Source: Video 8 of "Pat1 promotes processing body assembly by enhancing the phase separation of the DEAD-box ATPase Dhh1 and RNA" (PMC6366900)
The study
The authors use yeast genetics, live imaging and purified proteins to ask how processing bodies (PBs), cytoplasmic mRNA-protein granules, are regulated by Pat1, the DEAD-box ATPase Dhh1 and Not1.

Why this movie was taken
It is one of three cycloheximide movies used to compare PB turnover between strains; the others show wild-type DHH1 and the catalytically dead dhh1 DQAD mutant. Here living Saccharomyces cerevisiae carry PAT1 under a galactose promoter. They were grown in raffinose, given 2% galactose for 2 h to overexpress Pat1, then treated with 50 µg/mL cycloheximide, which traps mRNAs on ribosomes. Single greyscale channel: Dcp2-mCherry, a decapping-enzyme subunit used as a PB marker. Wide-field fluorescence, single plane, one panel, one frame every 5 min; the caption gives 90 min of treatment. The file holds about 24 distinct frames, more than 90 min needs, so exact start and end times are unsure. No clock or scale bar is visible in the first and last frames.

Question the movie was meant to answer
How do the number and brightness of Dcp2-mCherry foci behave over time in cycloheximide when Pat1 is overexpressed?

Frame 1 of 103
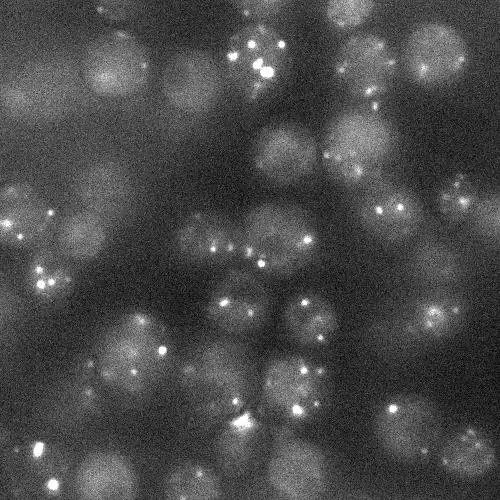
These yeast cells have gathered part of their Dcp2 into processing bodies, while the rest remains dissolved in the cytoplasm. Many in-focus cells hold one to several bright Dcp2-mCherry foci over a dim diffuse signal, and one cell has at least five intense ones.

Processing bodies are condensates of mRNAs that have left translation, together with decapping factors such as Dcp2, Pat1 and Dhh1. From earlier work, Dhh1 bound to ATP and RNA favours assembly, and Pat1 promotes it. Not1 stimulates Dhh1's ATPase, which should release RNA and let the bodies dissolve. Without stress, yeast normally show few processing bodies, so the abundant foci here fit two hours of galactose-driven Pat1 excess, although this movie has no uninduced control.

Cycloheximide freezes ribosomes on mRNAs and so cuts off the supply of untranslated mRNA. If the bodies constantly exchange RNA with the translating pool, they should shrink and disappear; if excess Pat1 slows that turnover, they should persist.

Foci differ widely between cells, perhaps because Pat1 induction is uneven. Cells that appear empty may simply have foci outside this single focal plane, so their count is a minimum. This frame is the baseline, at or near drug addition, and cannot yet reveal turnover.

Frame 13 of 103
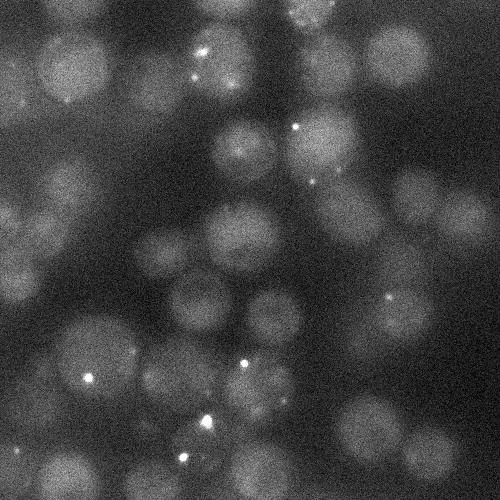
Processing bodies are now dissolving in most of these cells, so Pat1 excess has not locked Dcp2 into permanent granules. Clear foci in the plane fall from about 64 to 34 in the first 5 min and to 13 by now, probably about 15 min in. Cells in the centre of the group lost their bright foci in that first step, others cleared more gradually, and many now show only smooth cytoplasmic Dcp2-mCherry. The cell that began with at least five intense foci keeps about three, mostly dimmer.

With ribosomes frozen on mRNAs, the bodies probably lose RNA faster than it is replaced, while Not1-stimulated ATP hydrolysis by Dhh1 would let their components disperse. Bleaching or defocus alone fits poorly, since the diffuse signal persists and the surviving foci are sharp.

Dissolution is uneven: a few cells still hold very bright bodies, perhaps because they started larger or contain more Pat1. Bright foci that newly appear at one large cell's edge could have moved into the focal plane, so they do not prove new assembly. In the companion wild-type movie comparable foci are gone within about 10 min, which hints that Pat1 excess prolongs some bodies. Those bodies were fewer and were induced by starvation instead, so the comparison is loose.

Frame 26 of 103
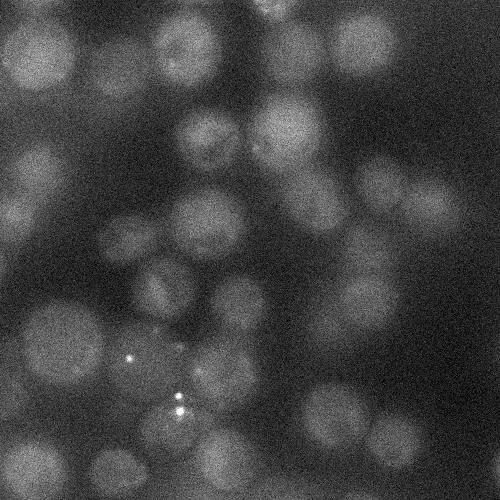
Processing bodies have almost finished dissolving across the group, probably about 30 min into cycloheximide, so even the bodies that outlasted the first wave are losing Dcp2. Clear foci fall from 13 to three, clustered in neighbouring cells, while most other cells show just diffuse Dcp2-mCherry.

The decline was not smooth. One multi-focus cell still held two intense bodies and several small ones early in the interval, then dropped to one dim focus and now has only a faint trace. The largest cell lost its single bright body. The steepest fall, from 12 foci to three, came with a shift of the field and was partly optical: two long-lived bodies dimmed to one clear focus and a faint one, then showed again as two bright foci, now closer together. A body in the neighbouring cell dimmed and recovered in the same steps. Movement through the focal plane explains these recoveries better than new assembly.

The recovered pair carries only about half the Dcp2-mCherry of the two bodies before the dip, as expected if Dcp2 is returning to the soluble pool, although one of the two now lies at a border between cells and may be a different body. Large bodies probably last longer because they have more RNA and protein to lose.

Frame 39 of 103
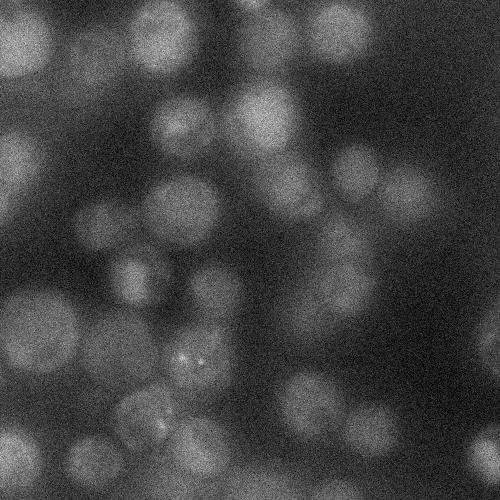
The last strongly bright processing bodies have now been lost from this focal plane, probably by about 45 min in cycloheximide, leaving only small, dim Dcp2 foci. The long-lived pair and the bright body in the neighbouring cell all vanished as sharp foci within about one 5-min step. Such an abrupt joint loss was partly movement out of focus: the cell that held the pair kept a smeared focus at one edge, which sharpened one step later to nearly the brightness of the weaker bodies just lost. By the end of the interval it too was gone, and only a weaker focus showed on the opposite side, so the bodies have probably shrunk as well.

The remnants are mobile. The cell beside it went from one faint focus to two, and the cell that began with many intense bodies showed a last dim spot at its edge before clearing. These are more likely small bodies drifting through the plane than new assembly, which should be starved of free mRNA.

Elsewhere Dcp2 stays diffuse. The broad bright zones in two central cells are too large and smooth for processing bodies, and are probably cytoplasm pushed aside by the vacuole. Even with excess Pat1, then, most bodies remain able to disassemble.

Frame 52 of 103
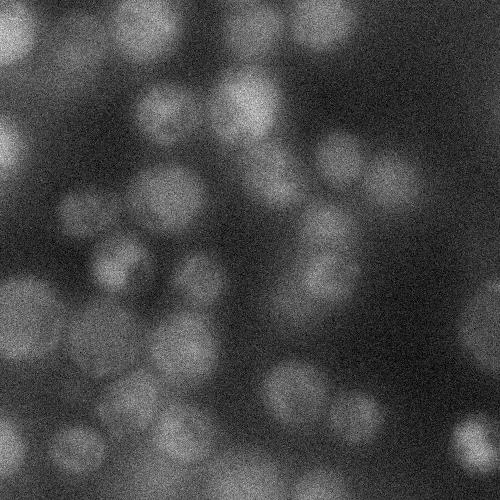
The last visible processing bodies have now disappeared, probably about an hour into cycloheximide, leaving every cell in this plane with only diffuse Dcp2-mCherry. The cell that had held the long-lived pair lost its remaining focus first, within about one 5-min step. Its neighbour went from two foci to one, which dimmed and then vanished. This stepwise fading of a still-sharp focus fits gradual loss of RNA and protein better than defocus alone, although bodies outside the plane or too faint to stand out could remain.

The diffuse signal does not fall and even rises by about 4% over the cells that stay in view, so Dcp2 has probably dispersed rather than been destroyed. Cycloheximide should also block its resynthesis, so this is largely older protein. The same block should stop further Pat1 production, so Pat1 excess may decline during the chase and help the last bodies dissolve.

The broad bright zones changed shape without condensing into foci, supporting cytoplasm moulded around a vacuole.

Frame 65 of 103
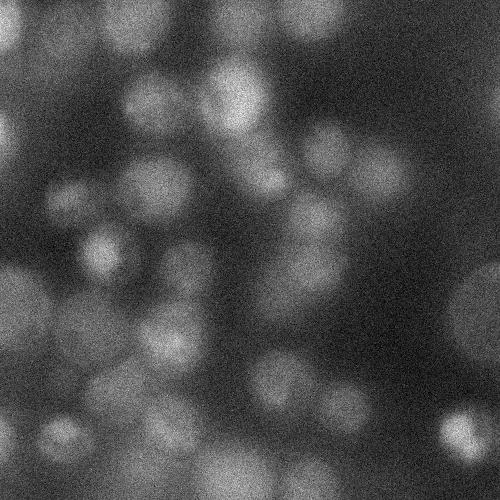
Processing bodies have not re-formed, probably some 75 min into cycloheximide, so Dcp2 stays dispersed in this plane. That fits a sustained shortage of ribosome-free mRNA: without RNA to bring them together, decapping factors may stay soluble even if excess Pat1 remains, although Pat1 itself is not imaged here.

The diffuse signal is climbing in nearly every cell, by about 8% overall in 15 min. New Dcp2-mCherry should be blocked by cycloheximide, so rising autofluorescence, a changing cell state or light from neighbouring layers are likelier than synthesis.

The cells also rearrange internally. In one small cell beside the centre of the group, a two-lobed Dcp2-mCherry zone gradually became a single rounded patch pressed to one side. One end of an elongated cell brightened steadily, and another small cell developed a bright upper half. These patches are soft-edged and span much of a cell, unlike the compact early foci. They are probably cytoplasm squeezed aside by a vacuole that moves or enlarges. Nuclear Dcp2 or defocused foci remain possible, since neither vacuole nor nucleus is labelled and only one plane is seen.

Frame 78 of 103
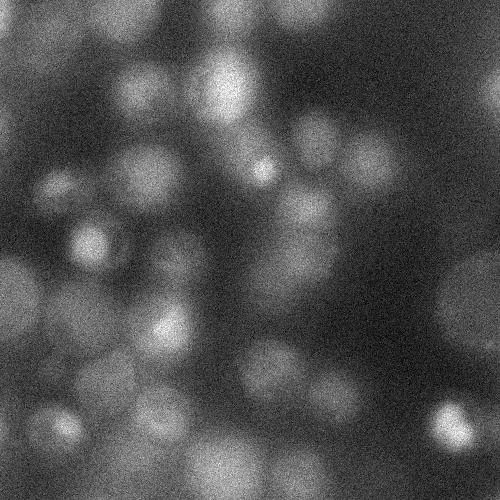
Most cells keep Dcp2 dispersed, probably near 90 min in cycloheximide, but a few now concentrate it into smaller, brighter regions. In the elongated cell, the broad bright end contracts stepwise into a rounded spot. A small cell's bright half narrows to a patch on one side, and one central cell builds a bright off-centre zone, mostly in the second half of the interval.

This gradual concentration weakens a purely passive picture of cytoplasm displaced by a vacuole, although an enlarging vacuole could still squeeze it into a smaller pocket. Most patches look too broad and soft for processing bodies and are nearer a nucleus in size; yeast Dcp2 can enter the nucleus, notably during starvation [PMC9684461], so nuclear Dcp2 is possible. The elongated cell's spot is the best candidate for renewed condensation, or for a defocused body.

Redistribution cannot be the whole story. The elongated cell's total signal rises by about 12% while its spot forms, and the cells together gain about 6%, so something also adds light, although cycloheximide should block new Dcp2. Autofluorescence or a change of focus could contribute. A faint speck at the edge of one large cell is too weak to count as a re-formed body.

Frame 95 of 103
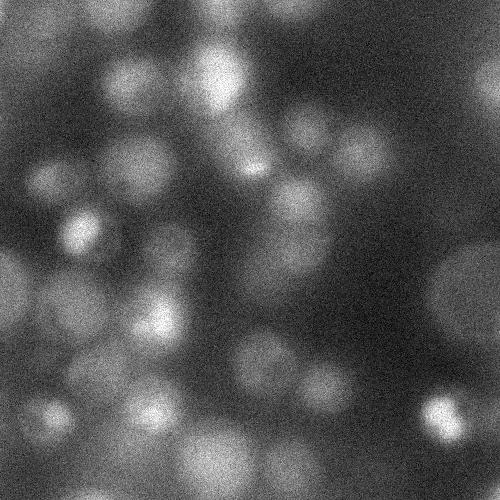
Dcp2 is still mostly dispersed, probably near 110 min if every step is 5 min, and the few cells with bright zones are reshaping them rather than rebuilding typical bodies. The elongated cell's spot stayed rounded for most of the interval, then flattened within the last step into a short bar against the cell end. That weakens the case for renewed condensation, since a small droplet should stay round; a cytoplasmic pocket squeezed by a vacuole fits better, though a tilted or defocused structure is possible. The central cell's zone became two-lobed, and a cell below it gradually built a bright patch, also broad and soft. The diffuse signal keeps rising, by a further 6% or so across the group, so these patches brighten against a general increase.

One compact focus did appear. At the edge of the large cell at the field boundary, a sharp bright speck showed for two steps, probably about 100 and 105 min, then was almost gone. It could be a small surviving or re-formed processing body moving through the plane, perhaps the same as the faint speck seen there before. Most cell outlines are now blurred, so similarly small bodies elsewhere could be missed.

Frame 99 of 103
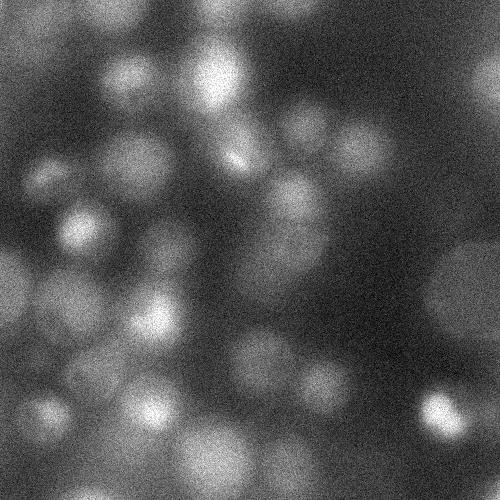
Processing bodies still do not re-form, and Dcp2 stays dispersed while the cell interior keeps shifting around it, over what is probably a single 5-min step. The elongated cell's Dcp2-mCherry bar has moved from the cell end to the adjoining side and turned from crosswise to oblique, still lying near the cell edge. A thin pocket of cytoplasm between a moving vacuole and the wall would do this, which modestly supports that reading. A rolling cell or a mobile elongated assembly could look the same, since the whole cell's outline changed too.

Smaller changes elsewhere are also redistribution: soft patches in two cells on the other side of the group become more band-like, and a small bright cell's zone becomes rounder. The central cell stays lopsided. None condenses into a compact focus, and the large cell's edge speck is no longer evident. Translation arrest therefore still appears to keep these cells short of the free mRNA needed for assembly, although blur could hide small bodies.

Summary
Processing bodies hold Dcp2 in condensates with untranslated mRNA, and they last only while RNA and protein enter as fast as they leave. Cycloheximide traps mRNA on ribosomes and cuts that supply. Dhh1's ATPase, stimulated by Not1, is thought to release the remaining RNA [PMC5096884], though neither protein is imaged here.

At the start, after two hours of Pat1 induction, many cells held one to several bright Dcp2-mCherry foci. About half the clear foci were gone within 5 min and four fifths by about 15 min. Three bright foci were left near 30 min, only small, dim ones near 45 min, and none in this plane near 60 min. Afterwards Dcp2 stayed mostly diffuse, apart from one speck in a large cell. In the second hour the signal rose in nearly every cell, and several gathered it into broad, soft zones that changed shape, possibly cytoplasm displaced by vacuoles. Times assume 5 min per distinct frame; the 24 frames reach about 115 min, past the captioned 90 min.

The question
With Pat1 overexpressed, most visible Dcp2-mCherry foci disappear in cycloheximide. Clear foci number about 64 at frame 1, 13 at frame 13, three at frame 26, two at frame 39 and none at frame 52. Brightness falls less evenly: some foci dim stepwise (frames 39–52), a few stay intense at frame 26, and some dim and recover as they cross the focal plane. The later bright zones (frames 78–99) are too broad to count as ordinary foci.

The companion movies put this between the two other strains. Counted the same way, wild-type foci go from 12 to 4 to none within about 10 min. In the dhh1 DQAD mutant 23 fall to 9 by about 20 min, hold there to about 35 min, and a few remain past 90 min. Pat1 excess therefore may let some bodies outlast wild-type ones, but does not stabilise them as strongly as loss of Dhh1's ATPase. This is only suggestive: each is one field and one plane, the focus drifts, the brightest foci here are saturated, and the two other strains made their bodies by starvation and began with fewer foci.

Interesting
1. Bodies differ in lifetime: a few in neighbouring cells outlast most others by 15 min or more. Larger bodies or higher Pat1 could explain this. The spread is clear, though focus affects individual cases; its cause is a guess. Tagging Pat1 in a second colour and taking z-stacks would relate lifetime to body volume and Pat1 level.

2. The diffuse signal rises by about a third between 30 and 115 min, while the two companion movies stay flat or fall by about 4%, and the soft zones brighten on top of this. Redistribution alone cannot add light, and cycloheximide should block synthesis. Late maturation of mCherry seems too small, about 5% with a time of 17 min in another yeast fusion [PMC5802385]. Autofluorescence, changed cell state or out-of-focus light are possible; the zones could be vacuole displacement, nuclear entry or defocused assemblies. Two hours of cycloheximide left starved cells viable in earlier work [PMC5096884], but that was not tested with excess Pat1. I am sure of the rise and unsure of its cause. An untagged strain, vacuole and nuclear markers and a viability dye would separate these.

3. A speck in one large cell was sharp at about 100 and 105 min, then nearly gone. It could be a cycloheximide-resistant or re-formed body. My confidence is low: it is one event at the field edge. Z-stacks with a second marker such as Edc3, plus a tagged mRNA, would test it.

